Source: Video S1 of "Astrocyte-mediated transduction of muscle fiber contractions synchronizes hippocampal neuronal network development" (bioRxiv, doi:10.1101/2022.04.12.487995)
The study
The authors grow primary skeletal muscle cells from the hindlimbs of 4-week-old CD1 mice on Matrigel-coated dishes and differentiate them into myotubes. They collect the medium around these cells and apply it to primary mouse hippocampal cultures, to ask how muscle-derived factors act on neurons and astrocytes. To test the role of muscle contraction, some muscle cultures receive N-benzyl-p-toluene sulphonamide (BTS, 10 µM), an inhibitor of skeletal muscle myosin II.

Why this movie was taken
It is the no-BTS (0 µM) control, paired with a second widefield movie of muscle with 10 µM BTS. It is a single greyscale widefield panel of the differentiated muscle culture, with no fluorescent marker described for it. The file has 200 frames of 256 by 256 pixels; no clock is printed and the frame interval is not stated. White scale bar 50 µm. No structures are labelled in the frames.

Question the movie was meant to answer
Without the inhibitor, is there any movement in the muscle culture, and if so where, how large and with what pattern over time?

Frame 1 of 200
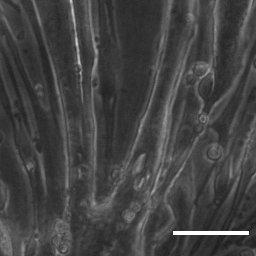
These are skeletal muscle cells that have fused into myotubes: long, multinucleate cells that build sarcomeres along their length. The frame supports this state, since elongated cells run side by side for more than 100 µm, fanning out from a crowded zone where several narrow or end. Two bright borders converge there on a blunt tip, probably the tapered end of one broad myotube, though a gap between neighbouring cells could look similar. The small round bodies among them are probably unfused or dying cells; without a marker I cannot tell which.

In cultured myotubes generally, spontaneous depolarisation can trigger contraction without a nerve. Voltage sensors in the membrane open ryanodine receptors, the sarcoplasmic reticulum releases calcium, troponin frees the actin sites, and myosin II pulls. Calcium reuptake then allows relaxation, and adhesion to Matrigel and neighbours helps restore length. BTS blocks the myosin step, so this untreated culture shows what the motors do when free to work.

Contrast here comes from cell edges and refractive differences, so calcium and sarcomere activity are not reported. The cells look well spread and differentiated, but one frame cannot tell rest from contraction. The test is whether myotubes shorten and recoil, and whether neighbours move together or are dragged passively.

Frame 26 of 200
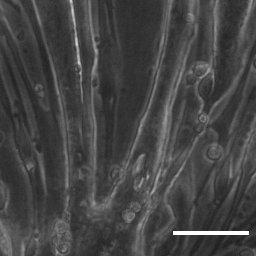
A myotube segment just left of the V twitches once in this interval and is back at rest by the current frame. It is quiet through frame 15. From frame 16 to 18 the lower of two small bodies on the left border of the V is pulled away from the blunt tip, by almost 3 µm at frame 17, while the upper body shifts only about 0.2 µm. The segment between them therefore shortens by roughly a tenth. The neighbouring thin cell edge dims over the same frames, most along its lower part, as expected if the cell thickens or tilts. The right border and the cells beyond it stay still, arguing against stage drift.

A rise and fall within about three frames fits contraction better than migration. A spontaneous depolarisation has probably released calcium from the sarcoplasmic reticulum, letting myosin II pull on actin; calcium reuptake would then end the pull, though neither is reported here. The body settles within about 0.3 µm of its start, so elastic elements and adhesions probably restored length. One event gives no rhythm, and the frame interval is unknown.

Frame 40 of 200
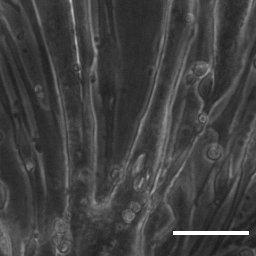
The myotube segment left of the V begins a second twitch, after resting since frame 19. Nothing shifts beyond the flicker until the end of this interval. Then, at the current frame, the lower small body on the left border moves about 2.6 µm along the cell axis, away from the blunt tip, while the body above moves only about 0.2 µm the other way, so the segment between them shortens. The neighbouring thin edge dims again, most along its lower part. The right border of the V and the cells beyond it stay still.

The abrupt onset at the same site, with the same size and direction as before, fits another calcium release and round of myosin II cross-bridge cycling better than slow migration, although no calcium is reported here. The blunt tip moves little, so adhesion probably limits the movement. Recoil from this pull is not yet visible, and which cell pulls and which is dragged is unclear. The two borders moving independently weakens my reading of the V as one broad myotube.

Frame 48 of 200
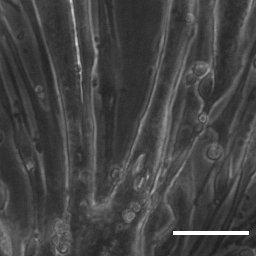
The myotube segment left of the V relaxes from its second twitch. The lower small body on the left border is still pulled at frame 41, by about 2 µm, and by frame 42 has come back to within about 0.4 µm of rest. The last few tenths of a micrometre take until about frame 46. The neighbouring thin edge brightens over the same few frames, so its dimming was a reversible change in cell shape or tilt. The right border and the tip hold still, so the motion remains local.

A fast release followed by a slow tail is what a strained, slightly viscous cell would show once its motors let go. Underneath, the sarcoplasmic reticulum has probably pumped calcium back, tropomyosin has blocked the actin sites again, and myosin II has detached. Myosin cannot push the cell longer, so stretched adhesions, neighbours and elastic proteins such as titin probably restore its length. Which cell pulls is still unclear, and two events about 24 frames apart give no rhythm.

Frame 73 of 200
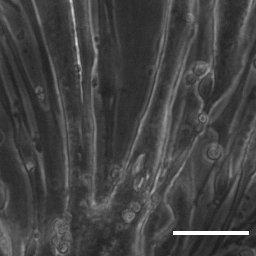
The same myotube segment left of the V twitches a third time and is back at rest by the current frame. The pull runs from frame 65 to 67, and at frame 66 the lower small body on the left border sits about 2.8 µm farther from the blunt tip. A body on the neighbouring thin edge shifts in the same direction at the same frame, by less than 1 µm, and the edge dims. The upper border body, the tip and the right border barely move.

Thin edge and left border moving in step suggests that they flank one myotube, whose shortening pulls both, though two coupled cells would look similar. Onsets near frames 16, 40 and 65 give gaps of about 24 and 25 frames, almost equal but too few to establish a rhythm. Cultured rat myotubes are often electrically coupled and fire together (PMC5095645); the still neighbours here suggest that excitation is not shared, or does not reach contraction threshold. Separately, a soft-edged small body near the foot of the segment creeps about 2 µm toward the tip, without recoil, so it is not part of the twitch.

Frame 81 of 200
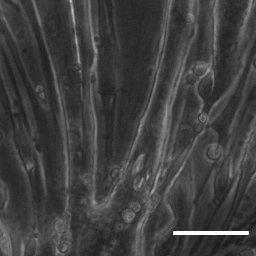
The same myotube segment left of the V starts a fourth twitch. It rests through frame 80; then within one frame the lower small body on the left border moves about 2 µm away from the blunt tip while the body above shifts about 0.2 µm. The neighbouring thin edge again loses its bright lower part, and the body on it shifts slightly the same way. That one-frame onset after a quiet stretch fits a triggered calcium release engaging many myosin heads together, though excitation itself is not visible.

The right border and the interior of the V hardly move; a dark patch there looks crisper, but the whole image changes in texture at this frame, so this does not show a mechanical link. Onsets now fall near frames 16, 40, 65 and 81, gaps of about 24, 25 and 16. The firing is recurrent but not strictly regular, as spontaneous membrane depolarisation could produce. Recoil has not yet been seen for this event.

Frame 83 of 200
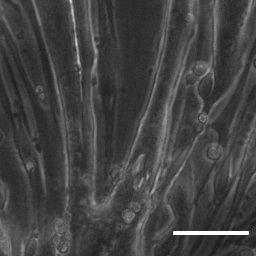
The myotube segment left of the V reaches the peak of its fourth twitch and then lets go. The lower small body on the left border is displaced furthest at frame 82, about 2.7 µm from rest, then moves about 1.9 µm back toward the blunt tip in a single frame. Roughly 0.8 µm of the pull remains at the current frame, so recovery is not complete, and the thin edge is brightening but still dimmer than at rest. The body above, the tip and the right border barely move.

The pull is held for about two frames before release, which fits a brief twitch rather than a sustained contraction. Calcium uptake by the sarcoplasmic reticulum is probably shutting off myosin II attachment, letting strained adhesions and elastic proteins lengthen the cell. Release is nearly as fast as the onset, so little seems to resist the recoil.

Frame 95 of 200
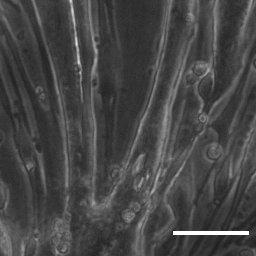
The myotube segment left of the V first finishes relaxing from its fourth twitch, then fires a fifth. By about frame 85 the lower small body on the left border has come back the remaining 0.8 µm toward the blunt tip. The segment rests through frame 89. The next pull begins at frame 90, and at frame 91 the body sits about 2.8 µm farther from the tip and the neighbouring thin edge has lost its bright lower part. The body is back within 0.3 µm of rest by frame 93, while the body above and the right border barely move.

Onsets now fall near frames 16, 40, 65, 81 and 90, so the gaps run about 24, 25, 16 and 9. The membrane may be reaching threshold sooner in the later events, though five events cannot establish a trend. The unchanged size of the pull suggests that the sarcoplasmic reticulum still reloads enough calcium within this shorter rest.

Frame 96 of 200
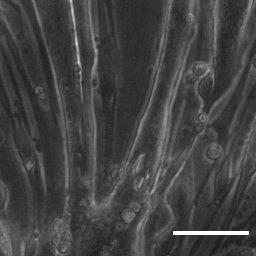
The myotube segment left of the V stays relaxed over this single frame step, with no sixth twitch starting. The lower small body on its left border holds its position to within the frame-to-frame flicker, the neighbouring thin edge keeps its bright lower part, and the blunt tip and right border stay put. Fine texture changes slightly across the whole field, including in cells that have not twitched, so it probably comes from image compression rather than contraction.

The fifth pull has therefore not passed straight into another or left a held shortening. Calcium is probably back in the sarcoplasmic reticulum and few myosin II heads are bound, although neither is visible here. The segment has now been quiet for only a few frames, too short a pause to show whether the shorter gaps between twitches will continue.

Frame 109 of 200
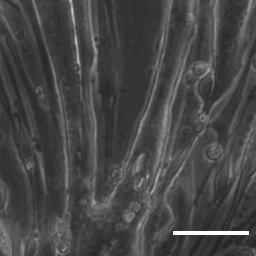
The myotube segment left of the V is beginning a sixth twitch. It rests through frame 108; then, at the current frame, the lower small body on the left border sits about 1.3 µm farther from the blunt tip, while the body above, the tip and the right border barely move. The neighbouring thin edge again dims along its lower part. The fast onset after a rest fits another triggered calcium release recruiting myosin II, though neither is visible.

Onsets now fall near frames 16, 40, 65, 81, 90 and 109, with gaps of about 24, 25, 16, 9 and 19. The shortening of the gaps I suggested earlier therefore does not continue; irregular spontaneous depolarisation explains the pattern better than a membrane steadily growing more excitable. The pull has probably been caught on its way up, so its full size cannot yet be compared with earlier ones. Recoil has not yet been seen.

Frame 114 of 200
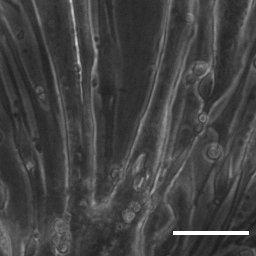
The myotube segment left of the V reaches the peak of its sixth twitch and relaxes. The lower small body on the left border is displaced furthest at frame 110, about 2.9 µm. By frame 111 it has returned most of the way toward the blunt tip, by frame 112 it is within 0.3 µm of rest, and the neighbouring thin edge has regained its bright lower part. Both then stay at rest, while the tip and right border hold still.

The pull and most of its release take about three frames, as in the earlier events, so each is probably one brief calcium pulse rather than a sustained contraction. The peak is as large after a 19-frame rest as after the 9-frame one, so calcium reloading probably did not limit the earlier twitch. Calcium reuptake would let myosin II detach and allow elastic elements and adhesions to restore length; no slip is evident.

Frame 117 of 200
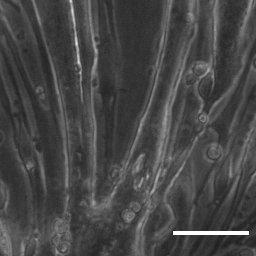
The myotube segment left of the V stays relaxed after its sixth twitch, and no seventh has begun. The lower small body on its left border holds its rest position and the neighbouring thin edge keeps its bright lower part. To the right of the V, the cell borders and the attached round body change only in fine texture, most likely from compression, so there is still no sign that those cells contract.

The length regained by frame 112 has now held for about five frames, which supports full relaxation without slip at the adhesions. Calcium is probably low again, with few myosin II heads bound, though neither is visible. Eight frames have passed since the onset near frame 109, almost the shortest gap seen so far, so this pause still fits irregular firing.

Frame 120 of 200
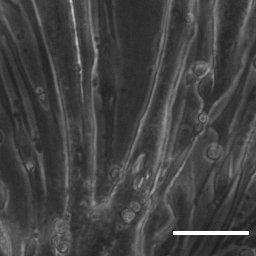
The myotube segment left of the V stays relaxed, and no seventh twitch starts. The lower small body on its left border keeps its rest position through all the frames up to the current one, the neighbouring thin edge keeps its lower part, and the blunt tip and right border hold still. The body attached to the thin edge and the cells right of the V change only in fine texture, within the frame-to-frame flicker.

Length has now held for about eight frames since recoil, so the adhesions and elastic elements carry the resting tension without visible creep. About 11 frames have passed since the last onset, longer than the shortest gap of 9 but within the range seen. The membrane is therefore probably between spontaneous depolarisations, with calcium stored and few myosin II heads bound, rather than fatigued or silenced; neither voltage nor calcium is reported here.

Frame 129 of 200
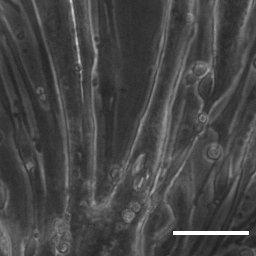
The myotube segment left of the V twitches a seventh time, and is back at rest by the current frame. It is quiet through frame 123. At frame 124 the lower small body on the left border sits about 2.7 µm farther from the blunt tip and the lower part of the neighbouring thin edge is dim; at frame 125 about 1.3 µm of the pull remains. The body is within 0.3 µm of rest by frame 126 and stays there, while the right border holds still.

The peak matches the earlier twitches, so myosin II engagement and calcium release are probably not weakening. From rest to near-full pull takes a single frame, and most of the release two more. The onset follows the last by about 15 frames, within the earlier range of 9 to 25. That supports the view that the preceding quiet was a pause between spontaneous depolarisations rather than fatigue. Similar size at different gaps suggests a nearly all-or-none response to each trigger, though the trigger itself is not reported.

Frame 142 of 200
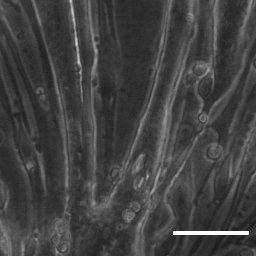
The myotube segment left of the V fires an eighth twitch early in this interval and has relaxed again well before the current frame. It is at rest at frame 131. At frame 132 the lower small body on the left border is already pulled by more than 1.5 µm, at frame 133 it sits about 2.6 µm farther from the blunt tip, and the neighbouring thin edge dims along its lower part. The body is nearly back by frame 134 and holds its rest position afterwards, while the right border stays still.

An onset at frame 132 follows the seventh by only about 8 frames, the shortest gap so far, yet the pull is close to normal size. Calcium stores and myosin II are therefore probably not running down, and eight frames is apparently enough for the membrane to recover and for calcium to reload. Short and long pauses still alternate without a clear beat, as irregular spontaneous depolarisation in one myotube would produce.

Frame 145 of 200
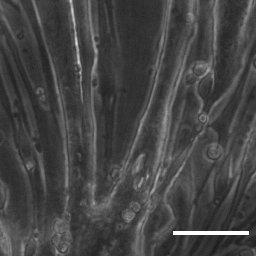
The myotube segment left of the V stays relaxed, and no ninth twitch starts. The lower small body on its left border keeps its rest position in every frame, the neighbouring thin edge keeps its bright lower part, and the blunt tip and right border hold still. The round bodies and cell edges right of the V change only in fine texture, within the flicker, so those cells still show no contraction of their own.

About 13 frames have now passed since the eighth onset near frame 132, longer than the shortest gap of about 8 but well short of the longest, about 25. The pause therefore fits irregular firing and does not by itself suggest fatigue. The segment is probably between spontaneous depolarisations, with calcium back in the sarcoplasmic reticulum and few myosin II heads bound, though neither is visible. Its resting position, unchanged within a few tenths of a micrometre after eight twitches, argues that the adhesions have not slipped noticeably.

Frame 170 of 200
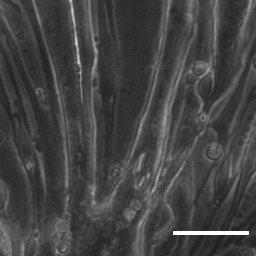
The myotube segment left of the V fires a ninth twitch early in this interval, then relaxes fully and stays quiet. It is at rest at frame 148. At frames 149 and 150 the lower small body on its left border sits about 2.5 µm farther from the blunt tip, the body above stays nearly put, and the neighbouring thin edge dims along its lower part. Most of the pull is released by frame 151 and the rest by about frame 153. The right border holds still.

The gap since the eighth onset is about 17 frames, within the earlier range, and the pull is of ordinary size, so calcium stores and myosin II are probably not running down. No further pull occurs in any frame up to the current one. Return to the same position again suggests elastic recoil without adhesion slip, and neighbours show no contraction of their own. Meanwhile the soft-edged body near the foot of the segment creeps on by about 2 to 3 µm toward the tip, one-way and smoothly, unlike the twitch.

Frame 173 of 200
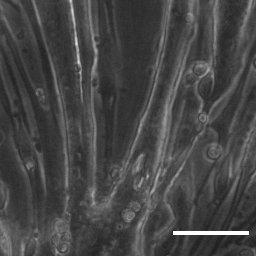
The myotube segment left of the V stays relaxed across these four consecutive frames, with no tenth twitch starting. The lower small body on its left border holds its rest position, the neighbouring thin edge keeps its bright lower part, and the blunt tip and right border do not move. The round bodies near the base of the fan gain sharper outlines after the first frame without being displaced. Similar sharpening appears in cells across the field, so it most likely reflects compression rather than contraction or a change in those cells.

About 24 frames have passed since the ninth onset, close to the longest gap seen, about 25. This pause therefore cannot yet show that firing is slowing. The segment is probably between spontaneous depolarisations, with low calcium and few myosin II heads bound, though neither is visible. Its resting position is still unchanged, which again argues against adhesion slip.

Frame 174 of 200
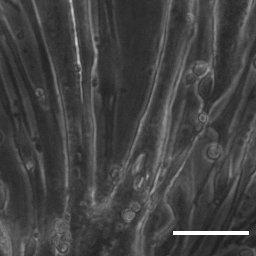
The myotube segment left of the V stays relaxed over this single frame step, with no tenth twitch starting. The lower small body on its left border keeps its rest position, the neighbouring thin edge keeps its bright lower part, and the blunt tip and right border hold their course. The elongated bodies and cell edges just right of the V change only in fine texture, without shortening or being dragged. Similar softening appears across the field, so it is most likely compression.

About 25 frames have now passed since the ninth onset, as long as the longest gap seen. One long pause is still compatible with irregular spontaneous depolarisation and does not show that firing has stopped. Calcium is probably low and few myosin II heads are bound, although neither is visible.

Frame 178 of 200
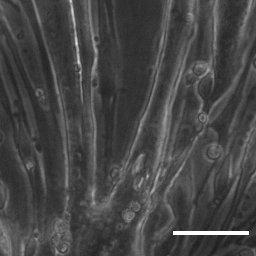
The myotube segment left of the V stays relaxed, and no tenth twitch starts in these consecutive frames. The lower small body on its left border holds its place to within the flicker and the neighbouring thin edge keeps its bright lower part throughout. The blunt tip and right border also hold, and the cells beyond them neither shorten nor get dragged.

About 29 frames have now passed since the ninth onset, longer than any earlier gap (about 25). One pause only slightly beyond the earlier range still fits irregular spontaneous depolarisation and does not establish fatigue or slower firing. The membrane is probably below threshold, with calcium held in the sarcoplasmic reticulum and few myosin II heads bound, though neither is visible.

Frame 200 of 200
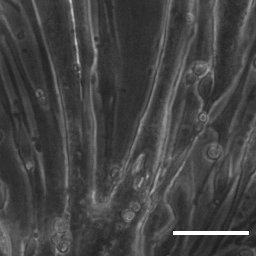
The myotube segment left of the V fires a tenth twitch as the movie ends. It rests through frame 197, with at most a hint of movement at 198. At frame 199 the lower small body on its left border sits about 2.9 µm farther from the blunt tip, and the neighbouring thin edge loses its bright lower part. By the current frame the body has already come back more than 1 µm, so release has begun but is not complete. The upper border body and the right border hold.

The gap is about 50 frames, twice the longest before. The full-sized pull argues that the long quiet was a pause in triggering, with calcium stores and myosin II still able to respond. The soft-edged body near the foot of the segment creeps a further 2 µm or so and now lies against the left border just above the tip.

Over the whole movie, untreated muscle here contracts locally, briefly and irregularly, by about 2.5 to 3 µm, while its neighbours stay quiet. Spontaneous depolarisation of one myotube is the likeliest cause; this movie alone cannot show that myosin II drives it.

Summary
Skeletal myotubes shorten when depolarisation releases calcium from the sarcoplasmic reticulum, exposing actin to myosin II; calcium reuptake ends the pull, and elastic proteins and adhesions restore length. None of these molecular steps is reported here. One myotube segment left of the V made ten small, reversible pulls, with onsets near frames 16, 40, 65, 81, 90, 109, 124, 132, 149 and 199. Each time a small body on the left border moved about 2.5–3 µm away from the blunt tip and the neighbouring thin edge dimmed, most along its lower part. The pull and most of its release took about three frames, with a slow tail of a few tenths of a micrometre. Gaps ranged from about 8 to 25 frames, then 50. Pull size did not depend visibly on the gap, so each trigger probably gave a nearly complete twitch. Irregular spontaneous depolarisation is the likeliest cause. The body returned to within about 0.3 µm of its start, so adhesions probably did not slip. Separately, a soft-edged small body near the foot of the segment crept about 17 µm toward the tip over the movie.

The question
Yes, the untreated culture moves, but only locally. The movement lies left of the V, mainly along its left border and the thin edge beside it, and reaches about 3 µm. The right border and the cells beyond it showed no contraction. Timing was irregular: ten brief twitches separated by unequal pauses. Frames 17, 82, 110 and 199 show the pull best, against rest at frames 1, 114 and 145. The answer is clear for presence, place, size and order; without a frame interval there is no rate. The paired culture with 10 µM BTS shows no comparable pulls, only a slow shift of its field by about 1 µm. That fits dependence on myosin II, and 5 µM BTS stops nerve-evoked contraction of mouse diaphragm (PMC5130989), but one different field per condition cannot prove it.

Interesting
1. The segment between the two bodies on the left border shortens by roughly a tenth: the upper body moves only about 0.2 µm and the lower one almost 3 µm. The border below follows less and less toward the tip, so that stretch is probably passively extended, implying uneven sarcomere activity or stiffness. Sure of the motion, less of the cause. Test: track labelled Z-discs with a calcium indicator, then stain for adhesions.

2. Neighbouring myotubes stay quiet although they lie close by, with cells to the left shifting by about 0.2 µm at most. Cultured rat myotubes often fire together through electrical coupling (PMC5095645). These neighbours may be less mature, uncoupled or below threshold. Fairly sure of the quiet, unsure why. Test: stimulate the whole field electrically and image calcium, then stain for sarcomeres and connexins.

3. The thin edge and the left border move in the same frames and direction, so they may be two sides of one narrow myotube, with the V a separate space or cell; the interior of the V does not move with the pulls. Two tightly coupled cells would look alike. Moderate confidence. Test: membrane and nuclear labelling with fast confocal imaging, or dye filling of the segment.

